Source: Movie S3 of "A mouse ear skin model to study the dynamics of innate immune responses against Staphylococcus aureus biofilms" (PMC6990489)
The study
The authors inject calibrated doses of planktonic or biofilm S. aureus, or culture medium alone as control, into the ear skin of living, anaesthetised LysM-EGFP transgenic mice, and use intravital confocal microscopy to follow the innate immune cells.

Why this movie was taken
It shows an early time point after intradermal injection of about 10^7 CFU of mCherry-LYO-S2 bacteria in biofilm form (24 h-old culture, homogenised). One sentence of the file's caption says planktonic, but its title, the main text and the matching figure times indicate biofilm. Green: EGFP+ phagocytic cells (mainly neutrophils and monocytes/macrophages). Magenta: mCherry bacteria; the hairs are autofluorescent and also appear magenta. Single panel; each frame is an average-intensity projection of a z-stack. Stacks are 45.15 s apart, 27 frames, about 20 min; the printed clock gives hours:minutes post-injection (04:20 to 04:39). Scale bar 100 µm.

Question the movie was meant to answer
Where are the EGFP+ cells relative to the injected bacteria, and how do they move during this period?

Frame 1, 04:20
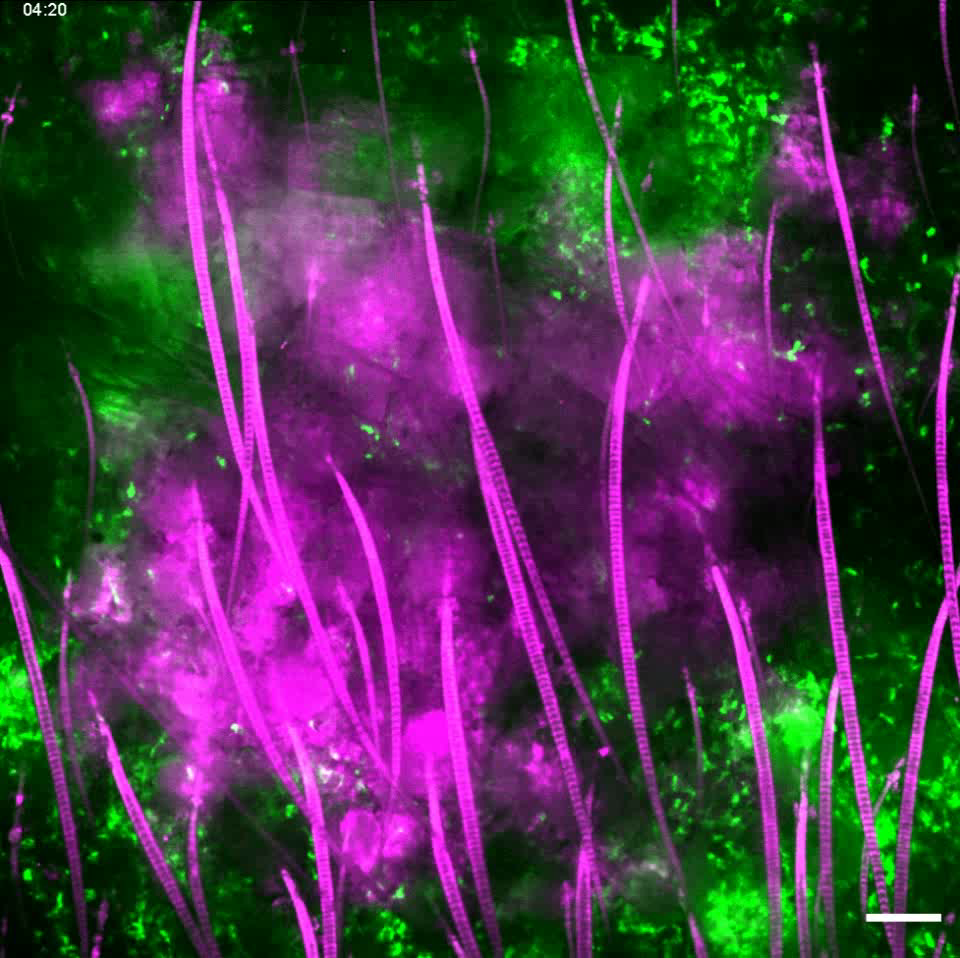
The system is the ear skin of a living mouse, where innate immune cells confront a deposit of *S. aureus* biofilm. In LysM-EGFP mice, neutrophils usually carry the strongest EGFP, with monocytes and macrophages generally dimmer, though single cells cannot be typed here. In other skin infections, bacterial products and host signals such as complement fragments, chemokines and leukotriene B4 draw neutrophils out of venules and through the dermis, where they engulf bacteria. Homogenised biofilm still carries clumps and matrix that may hinder access and uptake, so the movie asks whether phagocytes reach the bacteria and whether they keep moving.

At 4 h 20 min, recruitment is probably well under way, although no pre-injection frame confirms it. The mCherry bacteria form a broad, patchy deposit with dense clumps, distinct from the banded autofluorescent hairs. EGFP+ cells crowd around it, singly and in compact clusters, as the close-up shows, while only scattered cells appear over its interior. The phagocytes therefore seem to gather at the margin, perhaps because they are still arriving or are held back there. Both signals coincide at a few border spots, which could mean contact or uptake, but a projection can also superimpose cells at different depths. Movement cannot be judged yet.

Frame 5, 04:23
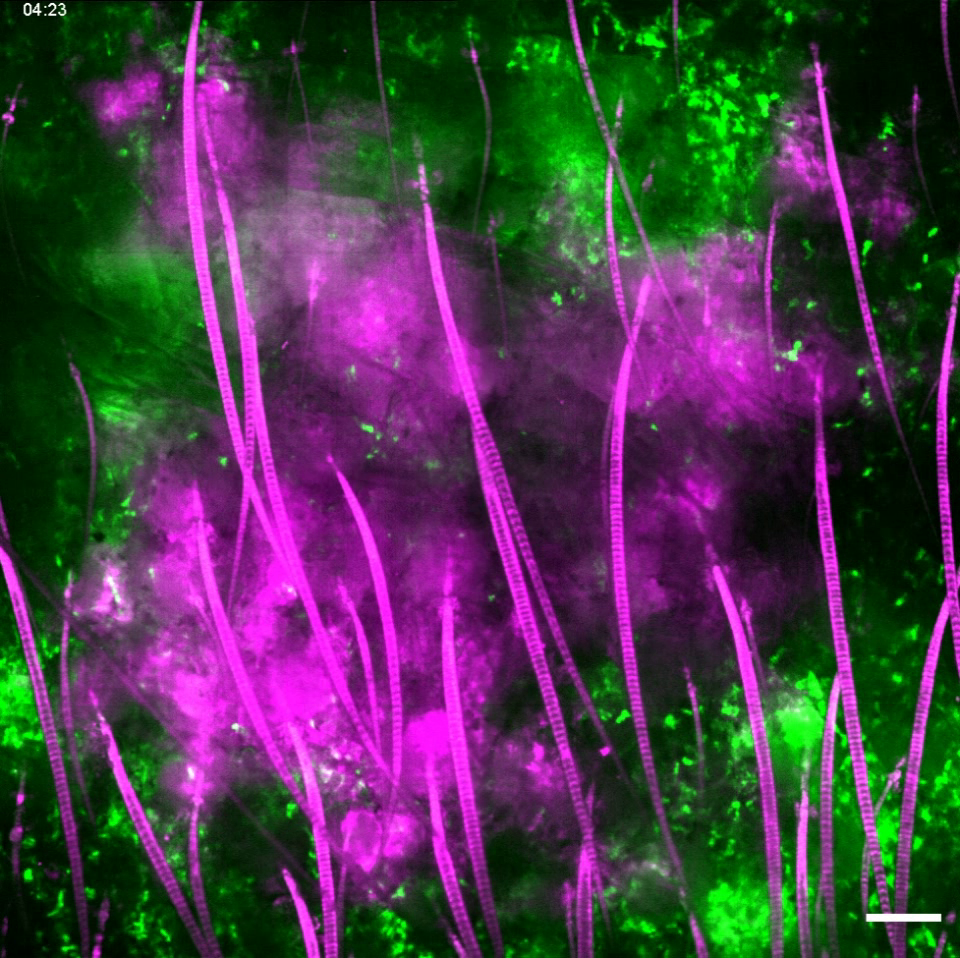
The phagocytes are active, but over these three minutes they rearrange locally rather than advance as a front. In the band bordering the deposit, individual EGFP+ cells change outline and shift by roughly a cell length relative to the nearly stationary hairs, with no shared direction toward the bacteria. This fits amoeboid crawling, probably driven by actin-rich protrusion at the front and myosin contraction at the rear, although cells moving in depth would also appear to change shape or brightness in the projection. The compact clusters largely hold their place, so their cells may be confined, adherent or already engaged locally.

The mCherry deposit keeps its clumps and outline, and its interior still holds only scattered EGFP+ cells. The marginal arrangement therefore persists without visible invasion or clearance. Local chemoattractants may be retaining cells at the edge, or the matrix may be impeding entry; three minutes cannot separate these from slow infiltration.

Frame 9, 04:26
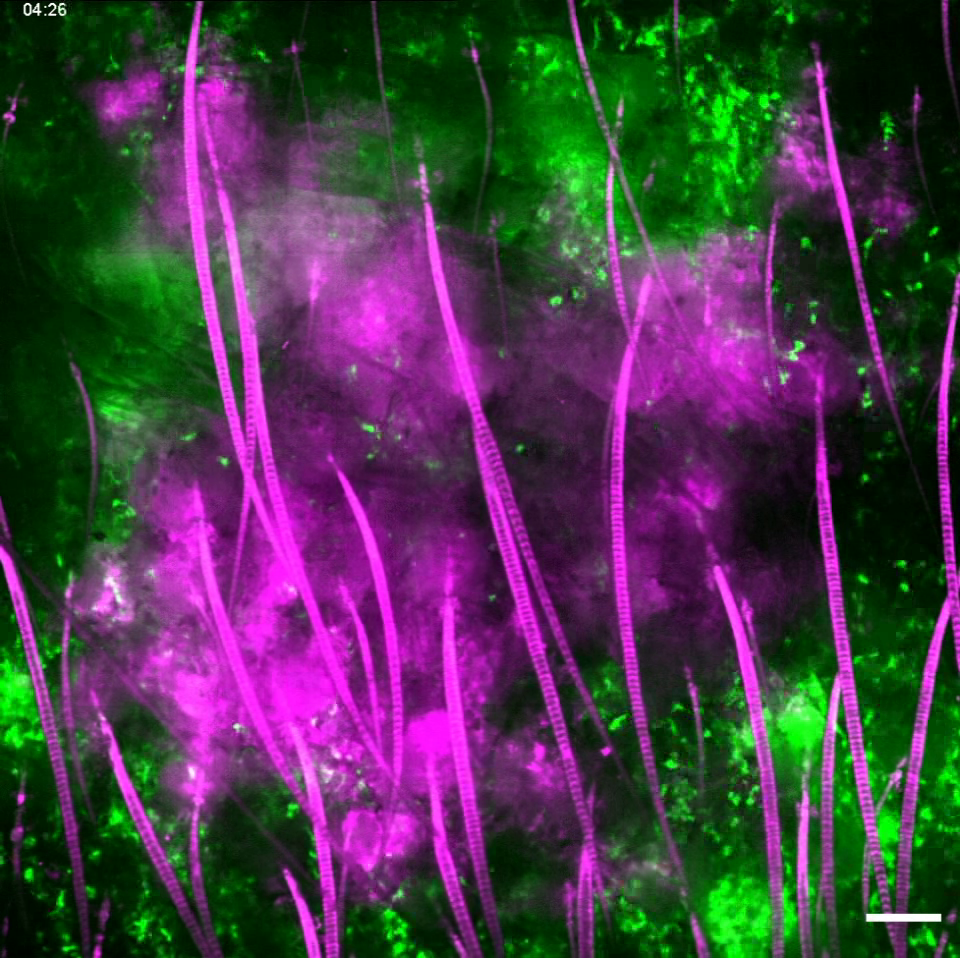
The phagocytes keep crawling locally and most stay at the margin, but a few are now moving over the edge of the biofilm itself. Beside the conspicuous EGFP+ cell at the upper deposit's rim, an EGFP+ body that first showed at 04:23 shifts about 15 µm onto the mCherry-positive area by 04:25, and a second, dimmer one appears further in. They may be crawling between bacterial clumps, or just above or below them, since depth is unresolved. In the tissue bordering the deposit, most EGFP+ cells shift by a cell length or less, while one in the sparse flank moves about 20 µm in three minutes. In the same ear model with another *S. aureus* strain, phagocytes facing biofilm moved more slowly and less directly than those facing planktonic bacteria, and only a few penetrated [PMC8435793]; this scene fits that pattern. Some cells appear to break into small pieces by 04:26, but blocky video compression produces this, so it is not evidence of toxin-driven lysis.

The compact clusters stay in place, as do the few EGFP+ cells deep in the deposit's interior, which may be adherent or engaged with bacteria. The mCherry clumps persist, so no clearance is detectable.

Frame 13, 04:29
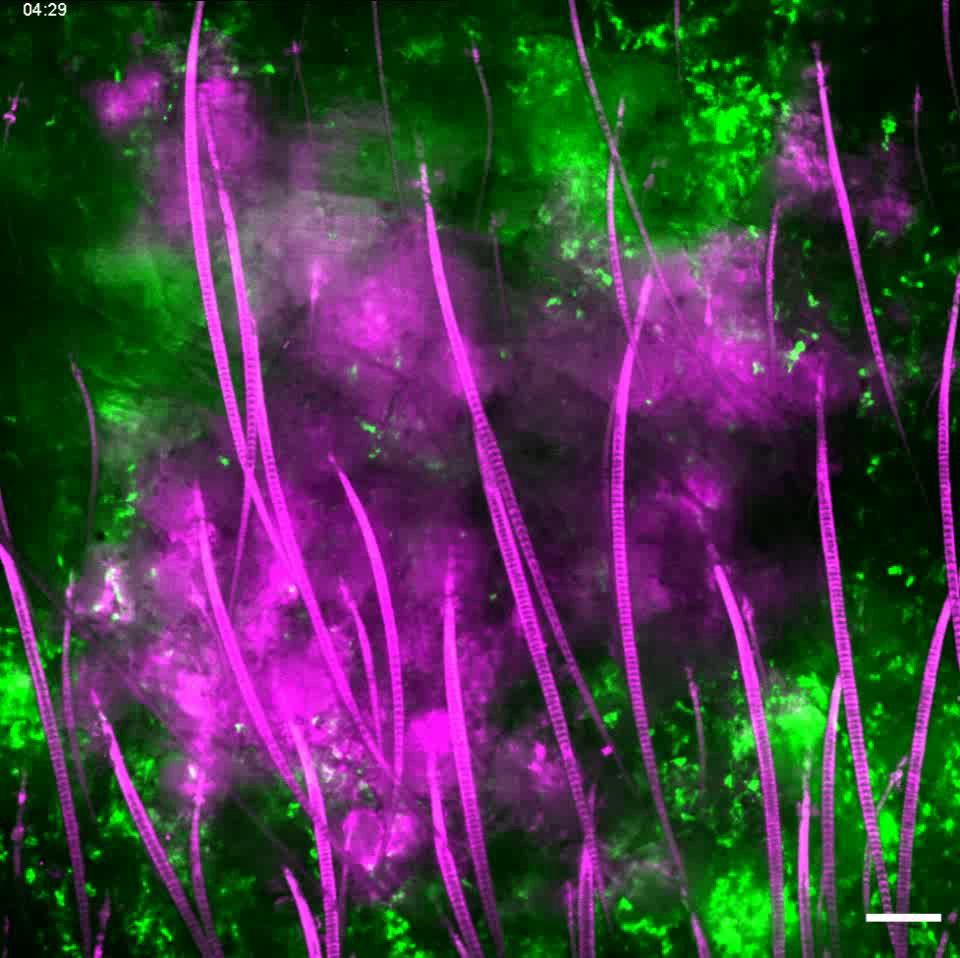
Most phagocytes remain confined around the biofilm, but one EGFP+ cell is now clearly travelling within the projected area of the upper deposit. The dim body that appeared there at 04:25 brightens and shifts about 25 µm further from the rim by 04:29, which fits a crawling cell rising into the imaged depth or passing less scattering bacteria. Its neighbour turns back and touches the conspicuous edge cell, whose body stays put. At the small bacterial clump set apart from the main deposit, an EGFP+ cell closes in from the adjoining tissue and reaches the clump's edge. The margin is therefore not an absolute barrier to movement, although contact and uptake are not resolved.

In the sparser tissue beside the deposit, neighbouring EGFP+ cells change shape and shift by about a cell length or less. Cells that looked broken up at 04:26, below the deposit near the dense cluster, are compact and bright again, which supports compression rather than lysis. The EGFP+ group above the deposit looks fuller, but recovered image detail explains that as well as recruitment would. The cells deep in the interior hold position, and the mCherry clumps are essentially unchanged.

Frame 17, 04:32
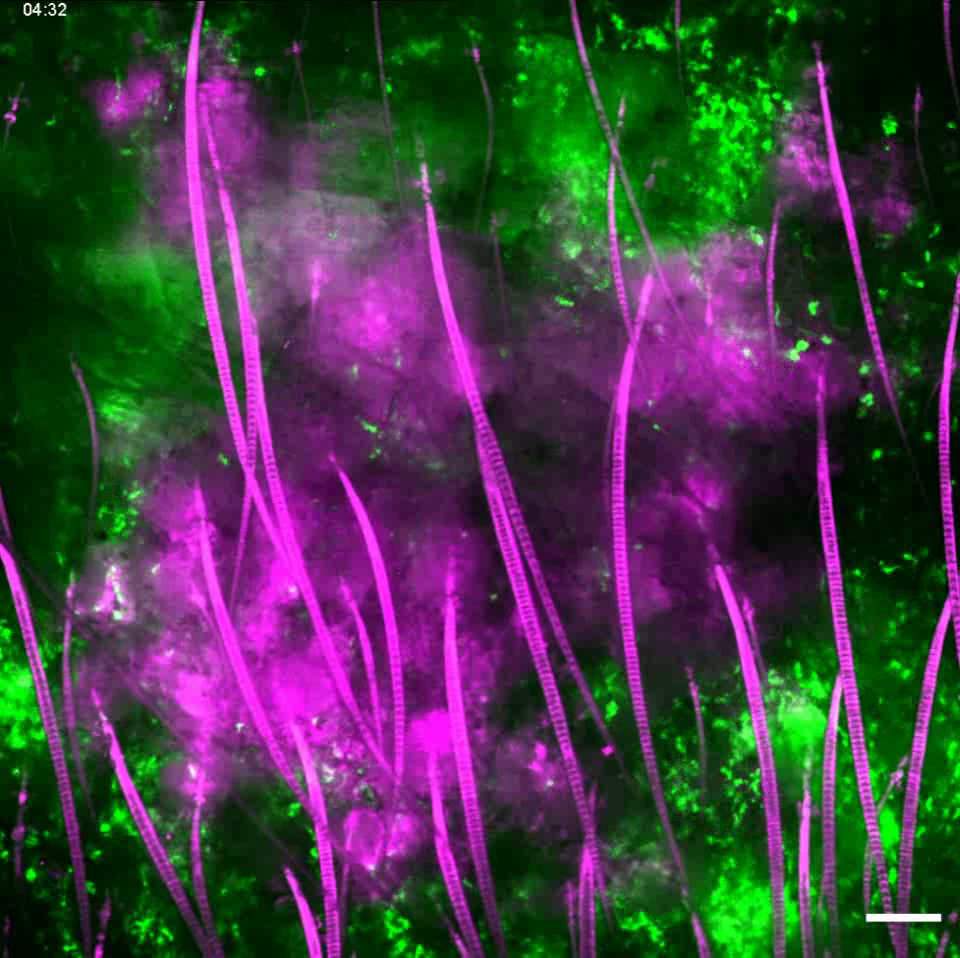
Individual phagocytes move onto bacteria at two places while the crowd around the biofilm stays where it was. At the small separate clump, the EGFP+ cell that had reached its edge pushes inward as a thin, drawn-out body, its leading part advancing about 25 µm by 04:32. In the upper deposit, the travelling cell turns and covers another 25 µm or so, still over mCherry-positive tissue. Both move at roughly 9 µm/min, so biofilm bacteria do not stop every cell, although the projection cannot show whether either one crawls between the bacteria or over them.

In the sparser tissue beside the deposit, one group of EGFP+ cells goes from compact bodies to a thin, drawn-out string. This could be a crawling cell stretching, or neighbours separating. Such elongation fits amoeboid movement through narrow gaps in dermal collagen, although the matrix is not visible here.

EGFP+ cells below the deposit look broken up again, and the group above it loses its fuller look; because both change together and had already reversed once, image coding remains likelier than lysis. The few cells deep in the interior and the edge cell remain in place, and the mCherry clumps persist, so entry is limited to single cells and no clearance is detectable.

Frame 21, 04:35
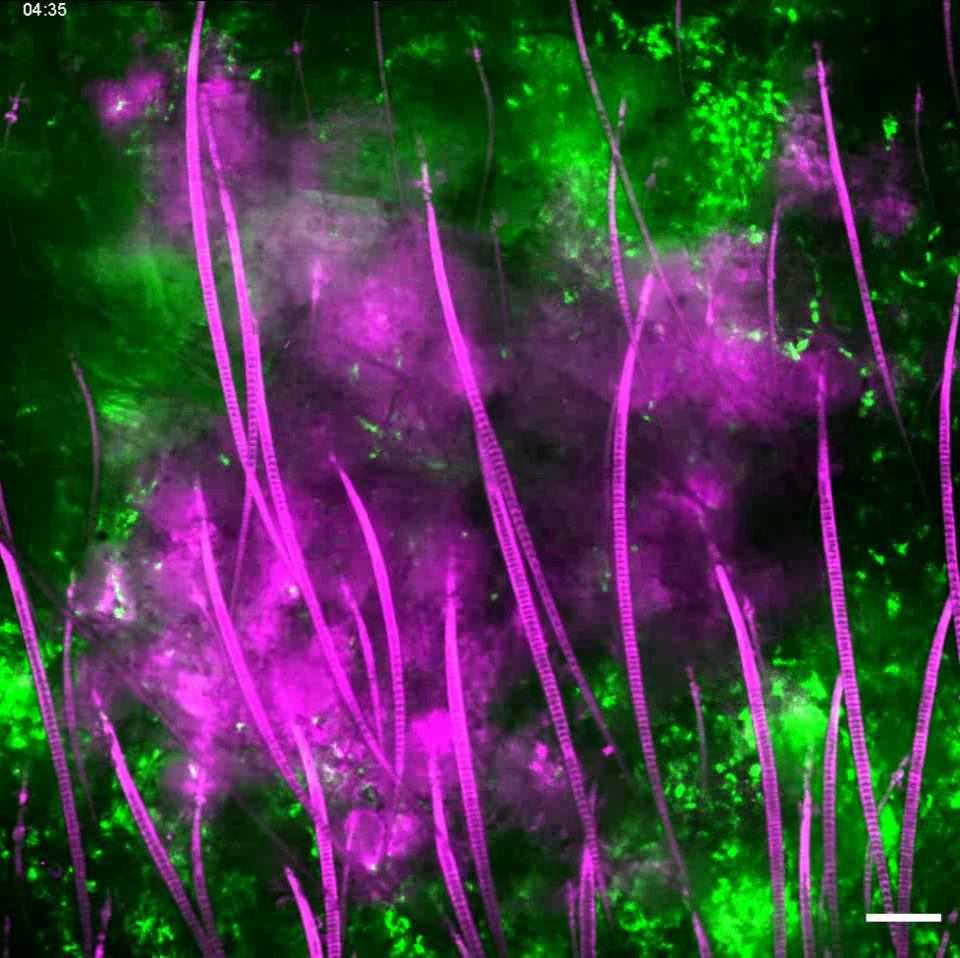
A phagocyte now sits in the core of the small separate bacterial clump, having crawled in from its edge over the previous minutes. Its drawn-out body shortens into a compact, bright spot at the clump's centre by 04:32–04:33 and stays there to 04:35. Such a stop fits engagement with bacteria, and in this ear model phagocytes slow when they contact bacteria [PMC7717515], but uptake is not resolved. In the upper deposit, the travelling cell moves about 25 µm onward across mCherry-positive tissue, so at least two cells have moved over bacteria rather than waiting at the margin.

In the sparser tissue beside the deposit, the string of EGFP+ cells resolves into two bodies that bend and shift separately, which favours neighbouring cells over one stretched cell. Another EGFP+ body approaches them from the denser tissue below, covering about 30 µm in three minutes, so movement here is more directed than elsewhere. The conspicuous edge cell keeps its place while fanning out short branches, and a slender cell beside it slides away along the deposit's rim.

The fragmented-looking cells below the deposit are again compact and rounded, further weakening the lysis reading. The deep interior gains no obvious crowd and its mCherry clumps remain.

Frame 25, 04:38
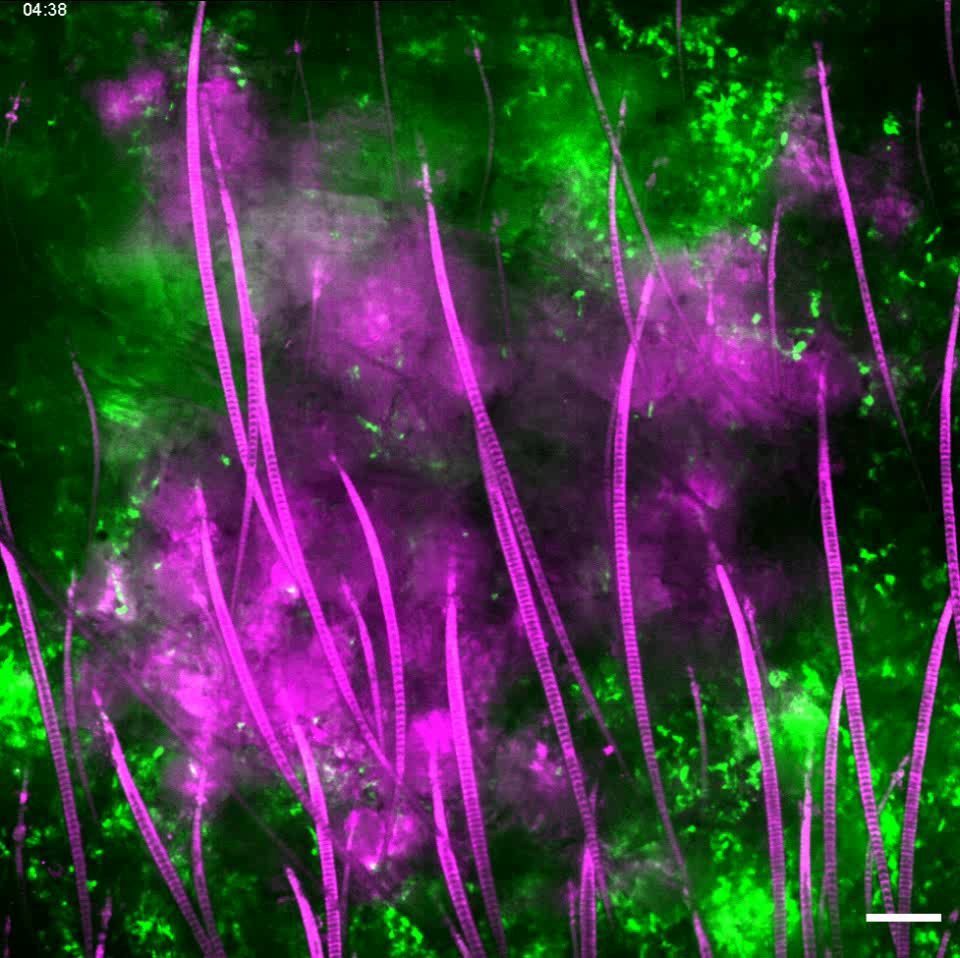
The phagocyte in the small bacterial clump moves on after a few minutes, leaving the mCherry signal behind. Its EGFP+ body stretches from the clump's core by 04:35 and slides 25–30 µm toward the opposite side, dimming as it goes; by 04:38 the core is free of it and a faint remnant lies near the far edge. It probably crossed the clump and sank in depth, and nothing shows that the clump was removed. In the upper deposit, the travelling cell elongates into two linked spots and then draws together about 20 µm further on, as a cell passing through a narrow gap might.

In the sparser tissue beside the deposit, the two neighbours from the string move closer together. The body that approached from below now resolves into two, which separate from each other, so cells are collecting in this flank. The conspicuous edge cell replaces its short branches with one long, curved extension that reaches along the deposit's rim, without moving its body. It may be exploring the border while anchored to matrix or bacteria.

The deep interior keeps its few stationary EGFP+ cells and its dense mCherry clumps, so single cells move over the biofilm but no group advances or visibly clears it.

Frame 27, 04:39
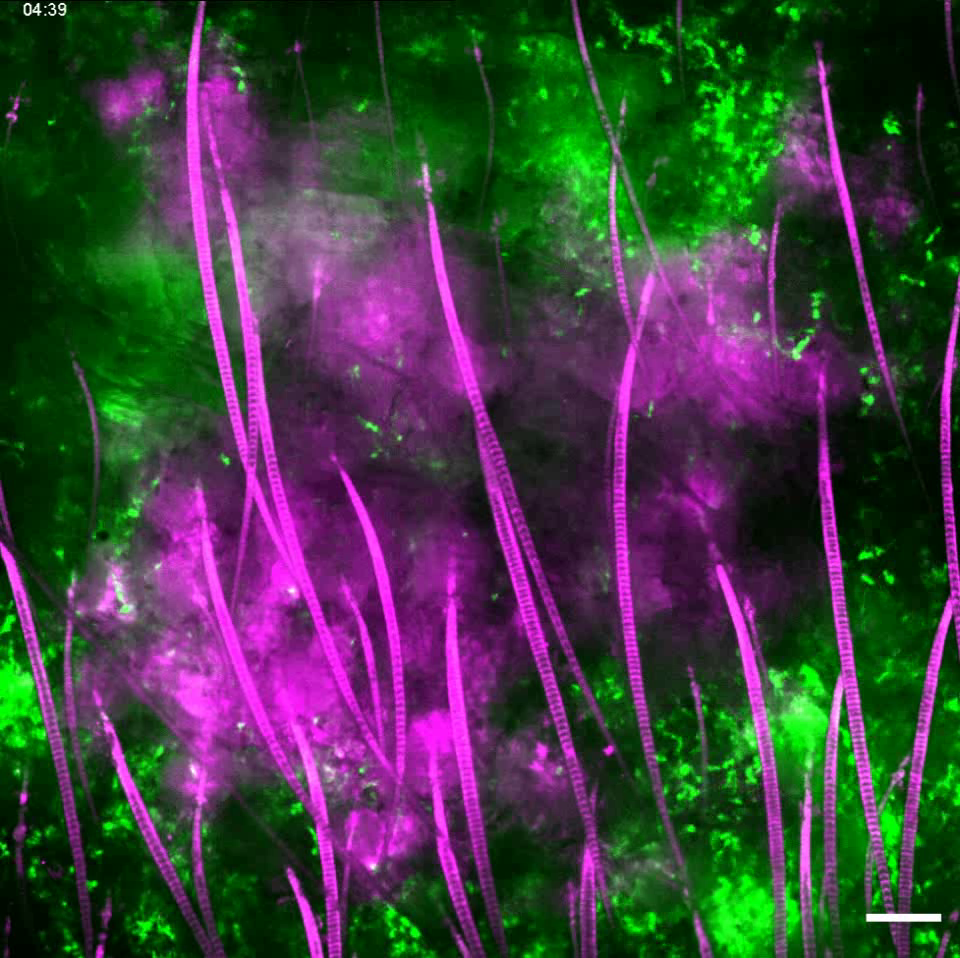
The phagocytes continue their local cycles of stretching and retracting to the end of the movie, with no group move into the biofilm. Over these 90 seconds the body of the conspicuous cell at the upper deposit's edge lengthens from about 31 to 39 µm, while its curved extension persists and its position does not change. This suggests that it is alive and probing while anchored. The cell that had travelled through the upper deposit pauses where it arrived, still over mCherry-positive tissue, roughly 90 µm from where it first showed at 04:25. In the sparser tissue, most EGFP+ cells reshape and shift by less than a cell length.

Over about 20 minutes, then, most phagocytes border the biofilm and move locally, while a few single cells cross bacteria at about 5–10 µm/min. The mCherry clumps keep their outline; their brightness falls by about 15%, but the hairs fade too, so bleaching is likelier than killing. Matrix obstruction, bacterial toxins or retention by local chemoattractants could each hold back the majority, but this movie cannot separate them. It also cannot exclude slower entry, or uptake hidden by the depth projection.

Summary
Phagocytes recruited into infected ear skin surround a deposit of biofilm *S. aureus*, where bacterial products and host chemoattractants probably draw them and matrix may hinder uptake. At 04:20, EGFP+ cells already crowd the tissue bordering the mCherry deposit, singly and in compact clusters, at several times their density over its interior. Over the next 19 minutes most change outline and shift by a cell length or less in three minutes, without a common heading, consistent with amoeboid crawling. The clusters and the cells deep in the interior hold their place. A few cells do more. One appears near the upper rim at 04:25 and travels about 90 µm over mCherry-positive tissue by 04:38. Another reaches a separate bacterial clump at 04:29, sits in its core from 04:32 to 04:35 and slides off toward the far side by 04:38. An edge cell branches, sends out a long extension and lengthens without leaving. The mCherry clumps keep their outline and fade slightly, as the hairs do, probably by bleaching. The phagocytes thus stay active around the biofilm with single-cell excursions onto it, but without mass entry or visible clearance; matrix obstruction, toxins or local retention could each explain this.

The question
The movie answers this partly. EGFP+ cells lie mainly around the bacterial deposit, with few over its interior; 04:20 and 04:39 show this arrangement at start and end. Most move locally, by reshaping and short shifts, without a clear shared advance inward, while single cells cross bacteria at about 5–10 µm/min; 04:29, 04:32, 04:35 and 04:38 show this best. In the same ear model with another strain, cells likewise stopped at the biofilm's periphery and only a few penetrated [PMC8435793]. Because depth is averaged, overlap does not prove contact or uptake, and cells above or below the bacteria may appear to be inside. Dense clusters hide individual paths, so a slight inward bias cannot be excluded. Without quantified comparison over several mice given planktonic bacteria or medium, the behaviour cannot be attributed to the biofilm form; the companion movie of medium alone also contains EGFP+ cells, so their presence as such is not specific.

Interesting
First, single cells move over bacteria (04:25–04:38), one through the upper deposit and one across the separate clump. They could be sampling bacteria and leaving without removing them. I am fairly sure of the movement, but unsure of contact. Faster three-dimensional imaging with a pH-sensitive bacterial label would test depth and uptake.

Second, the edge cell changes shape while its body stays put throughout, fanning out branches at 04:35 and a long curved extension by 04:38. It may be anchored to matrix, engaged with bacteria, or a resident macrophage; two touching cells are also possible. I am fairly sure of the behaviour, but not of cell type. Ly6G and macrophage labelling, with matrix-degrading enzymes or matrix-deficient strains, would help.

Third, in the sparse flank beside the deposit, the area of bright EGFP+ cells roughly triples between 04:20 and 04:39, and one body crawls in about 80 µm from 04:30 at about 9 µm/min. This could be local gathering, perhaps through leukotriene B4 relay, although cells rising in depth could contribute. I am moderately sure of the gathering, but have low confidence in the relay. Tracking in the original z-stacks, then blocking the LTB4 receptor, would test it.

